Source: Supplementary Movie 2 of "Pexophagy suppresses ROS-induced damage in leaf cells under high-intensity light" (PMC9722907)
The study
The authors work on leaf cells of the plant Arabidopsis thaliana and ask what autophagy (delivery of cell material to the vacuole for breakdown) has to do with peroxisomes when leaves are exposed to light of different intensities. They compare wild type with several autophagy (atg) mutants.

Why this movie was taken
It is part of the basic description of peroxisomes in living leaf mesophyll cells, one of a set with wild type and the atg7 mutant. This one shows the atg2(p1) mutant, which lacks normal function of the autophagy gene ATG2, after adaptation to normal white light (100 μmol m−2 s−1). Green is GFP-PTS1, a fluorescent protein targeted to peroxisomes; magenta is chloroplast autofluorescence. Single panel, confocal laser scanning microscope, one image every 5 s for about 250 s (50 frames); the printed clock is in min:s and runs from 00:00 to 04:05. Scale bar 10 µm.

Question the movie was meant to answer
How are peroxisomes arranged in atg2 mesophyll cells, and how do their position, grouping and movement behave over about four minutes?

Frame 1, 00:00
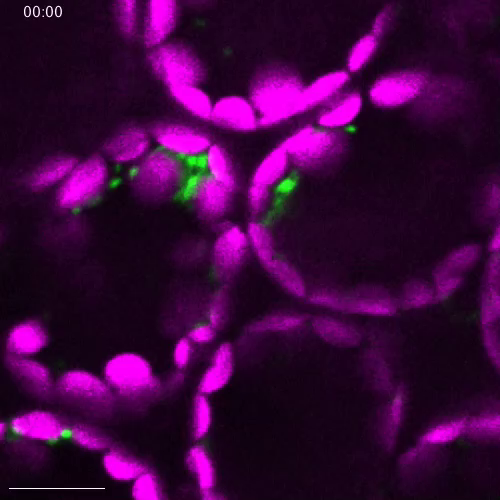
These are mesophyll cells, each with a large central vacuole (the dark interior) that presses a thin layer of cytoplasm against the wall. The chloroplasts, seen by their own autofluorescence, line that layer. The dark gap where three cells seem to meet could be an intercellular air space or cytoplasm without chloroplasts; one frame cannot tell. GFP-PTS1 is imported into peroxisomes, which handle photorespiratory glycolate from chloroplasts and detoxify the H2O2 this produces. In healthy leaf cells they are mostly separate bodies about 1 µm across, often touching chloroplasts and otherwise carried along actin by myosin. Worn peroxisomes are normally removed by autophagy. ATG2 transfers lipid into the growing autophagosome membrane, so without it this disposal should stall, and the movie asks where the undegraded peroxisomes sit and whether they still move.

At the start, the peroxisomes are unevenly distributed. Two neighbouring cells each hold a mass roughly 7 µm long including its dimmer parts, wedged among or lying beside chloroplasts, with brighter lumps inside a dimmer body; this suggests many peroxisomes packed together, though some of the dim signal may be out of focus. Only a few single peroxisomes lie elsewhere, mostly against chloroplasts, and long stretches of cytoplasm show almost none in this optical plane. Such clustering fits blocked pexophagy, but one frame cannot show whether the groups are stable or passing encounters.

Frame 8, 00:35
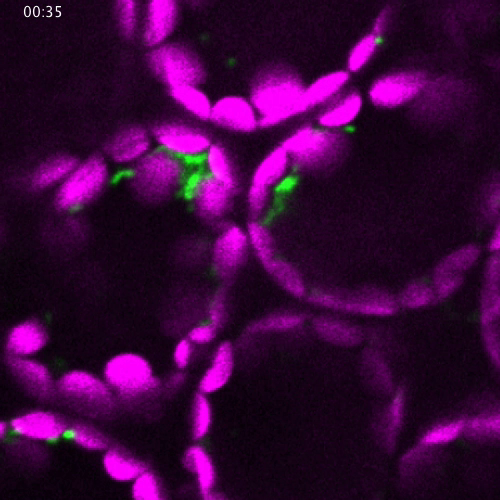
The two peroxisome groups are holding together as lasting assemblies rather than passing encounters. Over 35 s each stays against the same chloroplasts, and the compact bright lump in the right-hand cell barely shifts. Their dimmer parts do change outline, especially the inner edge of the left-hand group, so the members probably jostle while staying attached to each other or to chloroplasts.

Movement has not stopped in these cells. Beside the left-hand group, separate peroxisomes draw together between two chloroplasts and by 00:35 form one bent strand about 2.5 µm long. They may be touching end to end, or one may have stretched out; this resolution cannot show fusion. Two faint peroxisomes facing the upper cell's vacuole each creep about 1–1.5 µm, slowly enough for drifting cytoplasm. Another brightens in place at a chloroplast tip of that cell between 00:15 and 00:30, so it probably rose into focus rather than arriving along the layer. Several singles beside chloroplasts hardly move, which fits tethering. Loss of ATG2 therefore does not simply immobilise every peroxisome, though clustering alone does not prove blocked pexophagy.

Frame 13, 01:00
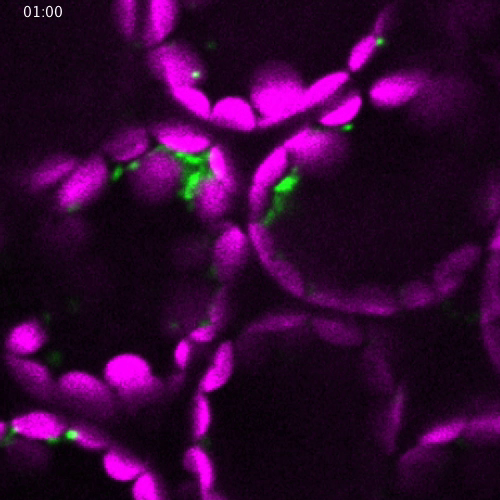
Motor-driven transport still works in these *atg2* cells, while the large groups stay put. In the upper cell, a faint peroxisome that had lain almost still out in the vacuole-filled interior, so probably in a cytoplasmic strand or the thin cortical layer, begins to shift at about 00:55. By 01:00 it is gone from there, and a bright spot sits on a chloroplast about 3 µm further along the same line. If this is the same body, it covered that distance in 5 s, roughly 0.6 µm/s, which fits stop-and-go myosin transport on actin better than diffusion. A second peroxisome coming into focus cannot be excluded.

The bent strand beside the left-hand group thins and comes apart into two bodies by about 00:50, which favours peroxisomes briefly in contact, although division of one stretched peroxisome remains possible. Both large groups keep their shape and chloroplast neighbours, so something probably holds their members together; the movie does not show what.

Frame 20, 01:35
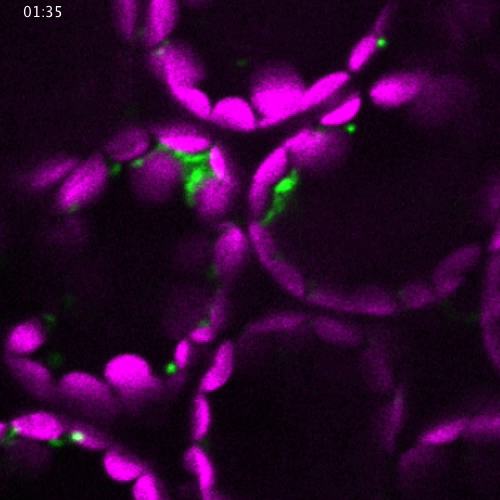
Single peroxisomes keep travelling in these *atg2* cells while the two clusters stay anchored. In the left-hand cell, a faint peroxisome in the cytoplasm facing the vacuole sharpens as it enters the optical plane. From about 01:10 it advances in one direction along the chloroplast-lined edge, covering roughly 4 µm by 01:35 and reaching a small chloroplast. Its speed, about 0.1–0.2 µm/s, is uneven but its direction persists, so slow actin–myosin transport or carriage by moving cytoplasm is more likely than diffusion. Whether it will dock there is not yet clear.

In the upper cell, the bright peroxisome moves on almost 3 µm by 01:05, then slows and stops near the junction of two chloroplasts, about 4 µm from its place at 01:00. A fast run that decays smoothly to a halt fits one motor-driven body coming to rest. The faint body still in that cell's interior is a second peroxisome that has been creeping there since the start.

The clusters only rearrange internally, chiefly the left-hand one. They release no clear member, so cohesion or chloroplast tethering probably holds them, rather than a general failure of transport.

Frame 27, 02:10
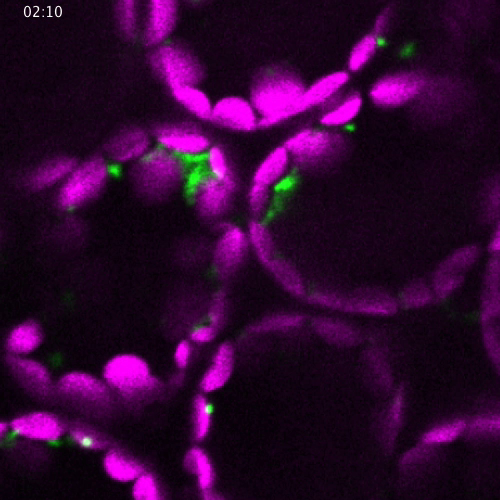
Single peroxisomes in these *atg2* cells switch between resting and travelling, and touching a chloroplast does not commit them to stay. The one that had reached the small chloroplast in the left-hand cell passes on. From 01:40 to 02:00 it is blurred, above or below the optical plane, but still advances; a sharp body on the same course lies over a chloroplast of the lower cell at 02:05 and on its vacuole-facing side at 02:10, nearly 6 µm from the 01:35 position (about 0.16 µm/s). Peroxisomes cannot cross walls, so if this is one body it probably travels in cytoplasm of another cell that overlaps both in depth; an exchange of bodies while blurred remains possible.

Another in the left-hand cell, nearly still beside a chloroplast until 02:00, shifts about 1.5 µm by 02:05 and is gone at 02:10. Such an abrupt departure suggests a brief tether giving way to motor-driven transport.

Near the left-hand cluster, a peroxisome coming round the outer side of a chloroplast meets a resident in the gap at 02:05; by 02:10 they form one brighter body. Contact or overlap is likelier than fusion. Both clusters keep their places, so their members are probably held more firmly than the singles.

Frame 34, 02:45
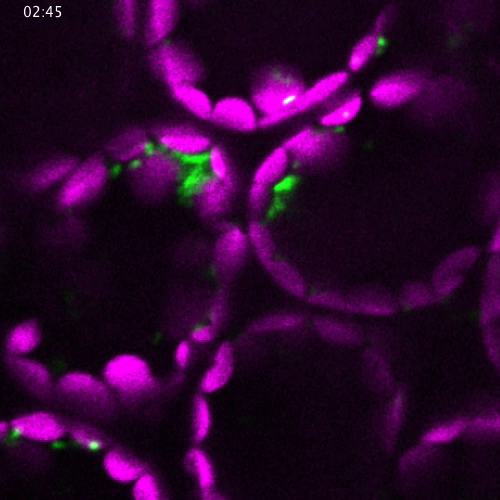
Peroxisomes are docking at chloroplasts and leaving them in these *atg2* cells. The one beside the lower cell's chloroplast pulls away toward that cell's interior, covering about 3 µm in 25 s on a steady course and fading as it leaves the optical plane. In contrast, at a chloroplast tip near the upper cell, a second peroxisome approaches the resident from about 2.5 µm away by 02:30 and stays beside it.

Another runs straight from an upper-cell chloroplast at 02:15, over the narrow gap, to a resident on the vacuole-facing side of the right-hand cell's chloroplast by 02:30: about 6 µm at 0.4 µm/s. This second course over an apparent cell border suggests that cytoplasm overlaps in depth there. An elongated body in the upper cell may cover about 4 µm between 02:30 and 02:35, then slows to little over 0.1 µm/s.

Beside the left-hand cluster, the merged body spreads out by 02:15, which favours contact over fusion. The newcomer moves past a second resident and by 02:25 stops against the cluster's outer margin, staying there, so the margin can gain a neighbour. Both cores remain anchored, but the right-hand cluster shortens from about 7 to 5.5 µm as its dim tail withdraws.

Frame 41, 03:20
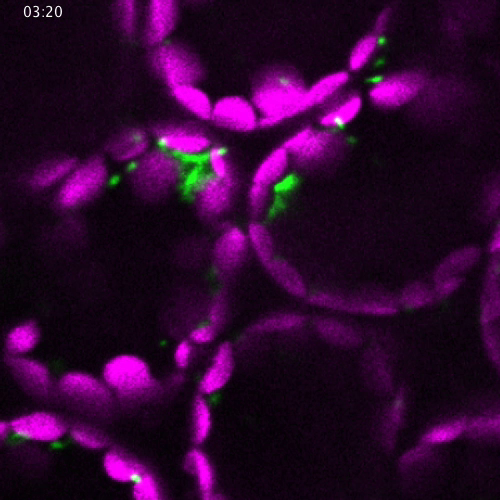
Peroxisome traffic increases in these *atg2* cells while both clusters stay anchored. In the lower-left cell, the peroxisome near a chloroplast tip glides steadily along the chloroplast row, covering nearly 6 µm in 35 s (about 0.17 µm/s). Such persistence fits actin–myosin transport or streaming cytoplasm rather than diffusion. Along the upper cell's edge, several bodies shuttle; some gather on a chloroplast on the far side of the narrow gap by 02:55–03:00. One stays there, which suggests docking, while another slips off toward the right-hand cell's interior at 03:10–03:15.

A peroxisome also appears in the dark gap between the three chloroplast arcs at 03:00. At 03:10–03:20 one, perhaps another, crosses that gap from the upper arc to a chloroplast beside the left-hand cluster, at about 0.35 µm/s. Peroxisomes cannot cross air, so thin cytoplasm must lie in that plane, perhaps belonging to a cell above or below. Whether this peroxisome joins the cluster or merely pauses is not yet clear. On the cluster's opposite margin, the earlier newcomer has rested for nearly a minute; at 03:20 a bright body lies on the adjoining chloroplast tip and a dimmer one on the next chloroplast, so that contact is loosening.

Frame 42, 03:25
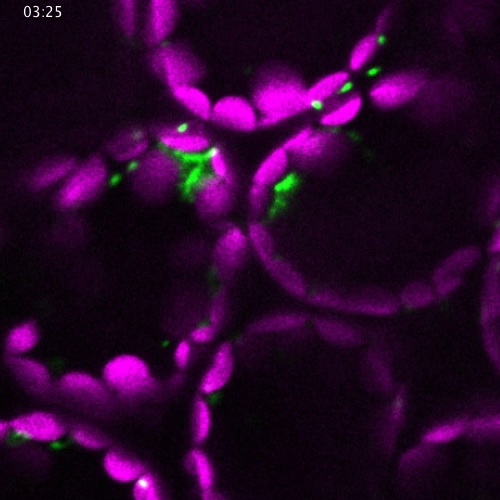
Single peroxisomes in these *atg2* cells leave chloroplasts and move fast, while both clusters stay put. The one that had settled on the far chloroplast by about 03:00 is missing from it, either gone or briefly out of the optical plane. Along the adjoining edge of the upper cell, three bodies now lie in a loose file; nearest-neighbour matches give steps of roughly 1–3 µm in 5 s. At up to about 0.6 µm/s this fits myosin transport on actin, but 5 s sampling leaves their identities uncertain.

Beside the left-hand cluster, the bright peroxisome leaves the chloroplast tip, and one, probably the same, appears about 2.5 µm away on that chloroplast's other side. This is probably the newcomer that had rested against the cluster's margin for about a minute, so that contact was reversible. The peroxisome that crossed the gap shifts about 1 µm onto a chloroplast tip at the cluster's opposite margin, so it has paused there without clearly joining. Mobile peroxisomes therefore come and go right next to a stationary cluster, which favours local retention of its members over a local lack of transport.

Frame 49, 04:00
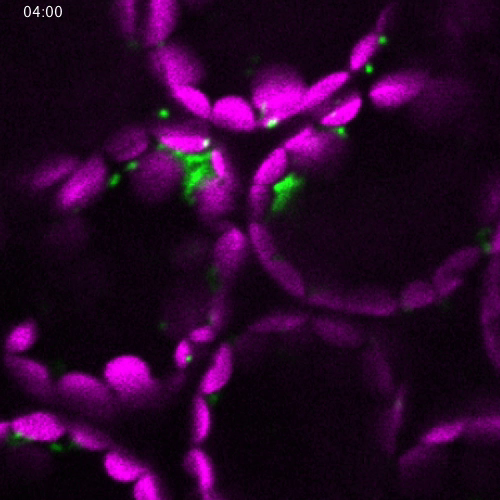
Single peroxisomes in these *atg2* cells make long, directed runs past both clusters, which still hold their places. The one that left the left-hand cluster's margin moves in even steps across the dark gap, then over the upper cell's chloroplasts into that cell's interior, covering about 8 µm in 20 s (0.4 µm/s) before fading. The constant step and heading fit one body under motor-driven transport or streaming. Since peroxisomes do not cross walls, it probably runs in cytoplasm that overlaps both cells in depth, or the border has been misread. A dimmer body beside the same margin also leaves, comes into focus in the gap by 03:45, about 4 µm away, and stays there almost still.

Along the upper cell's edge, another runs 2–3 µm between 03:30 and 03:35, then slows and has almost stopped on a chloroplast by 04:00. This fits transport giving way to tethering. On the chloroplast across the narrow gap, peroxisomes move more slowly, and one reaches its far side.

The visitor at the left-hand cluster's opposite margin shifts about 1 µm to a neighbouring chloroplast tip without clearly joining. Closeness alone therefore does not ensure capture. The right-hand cluster shortens again, to a little under 5 µm.

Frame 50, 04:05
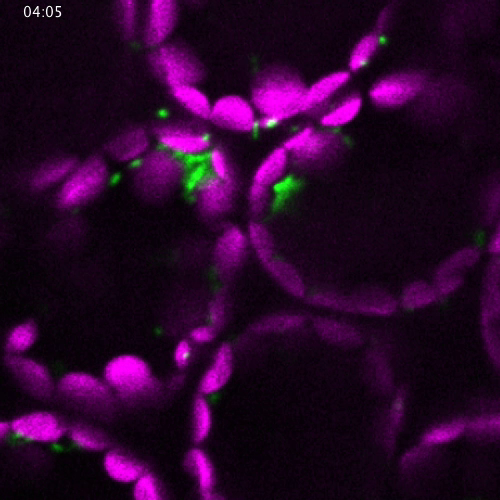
Both clusters end the movie anchored beside the same chloroplasts as at the start, while single peroxisomes around them still move. In the upper cell, the bright peroxisome that had slowed on a chloroplast stays put. Its fainter, elongated neighbour is gone from the chloroplast, and an elongated body lies about 2 µm further along the same course, between two chloroplasts at the cell margin. If they are the same, that is roughly 0.4 µm/s, consistent with myosin-driven transport; its length may be true stretching or motion during the scan. In the right-hand cell, the peroxisome on the vacuole-facing side of a chloroplast dims and shifts, probably leaving the plane. The visitor beside the left-hand cluster moves less than 1 µm and has still not clearly joined.

Over four minutes, then, these *atg2* cells combine working transport with selective, lasting retention, although the right-hand cluster has shortened from about 7 to 4.6 µm. In other work, aggregated peroxisomes of *atg2* leaves are highly oxidised and rich in inactive catalase (PMC3986517). Lasting clusters fit such peroxisomes awaiting blocked pexophagy, but this movie shows neither their condition nor what holds them together.

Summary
In these *atg2* mesophyll cells, peroxisomes share a thin cytoplasmic layer with chloroplasts around the vacuole. GFP-PTS1 shows two behaviours side by side. Two clusters, each about 7 µm long at the start including dim parts, stay beside the same chloroplasts from 00:00 to 04:05. They shift internally, and the right-hand one shortens to about 4.6 µm. A peroxisome from elsewhere stops against the left-hand cluster's margin at 02:25 and leaves about a minute later. Single peroxisomes rest against chloroplasts, some for nearly the whole movie, or travel. One in the lower-left cell stays near a chloroplast tip until after 02:10, then glides nearly 6 µm along the chloroplast row by 03:20. Others run at about 0.4 µm/s around 02:15–02:30 and 03:25–03:45, pause, and sometimes leave. These speeds fit actin–myosin transport or streaming, which the movie does not separate. ATG2 normally supplies lipid to growing autophagosomes, so the clusters may be peroxisomes that escaped disposal, but no autophagosome or degradation is visible here.

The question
The movie answers partly. Arrangement and grouping are clear for this field: two large clusters lie against chloroplasts, with scattered singles mostly beside chloroplasts (00:00, 01:00, 02:45, 04:05). Both clusters persist, while singles alternate between resting and directed movement; 02:05–02:30 and 03:20–04:00 show this best. In the wild-type companion movie, groups stay below about 4 µm, whereas the *atg7* field holds intermediate, looser groups that change during the movie. That is one field per genotype.

Individual tracks are less secure, because 5 s sampling and one optical plane allow mistaken identities. Several courses run straight across apparent cell borders or the gap between cells (01:10–02:35, 02:15–02:30, 03:25–03:45). Peroxisomes cannot cross walls, so some moving singles may belong to a cell lying above or below. The movie cannot show how many cells have clusters or whether blocked pexophagy causes them. Those need z-stacks, counts and autophagy markers.

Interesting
First, the right-hand cluster becomes more compact: its dim tail withdraws, chiefly after 02:20, while its bright part grows slightly. Members may be drawing together, or the cluster may be tilting out of plane. I am confident of the change, unsure of its cause. Fast z-stacks, with and without actin disruption, would test this.

Second, peroxisome movement increases from about 01:45, roughly threefold between the first and last minute, and a chloroplast in the left-hand cell narrows. The imaging laser might stimulate streaming and chloroplast movement; chance, focal drift or fading chlorophyll signal could also contribute. Confidence in a laser effect is low. Varying laser dose, or using a red peroxisome marker and phototropin mutants, would test it.

Third, some singles stay beside one chloroplast for nearly four minutes while others leave within seconds, and a peroxisome can rest against a cluster for a minute and still leave. This suggests tethers of different strength, perhaps linked to peroxisome condition. Confidence in the difference is moderate. Optical-tweezer pulling combined with a peroxisomal redox sensor would test the link.

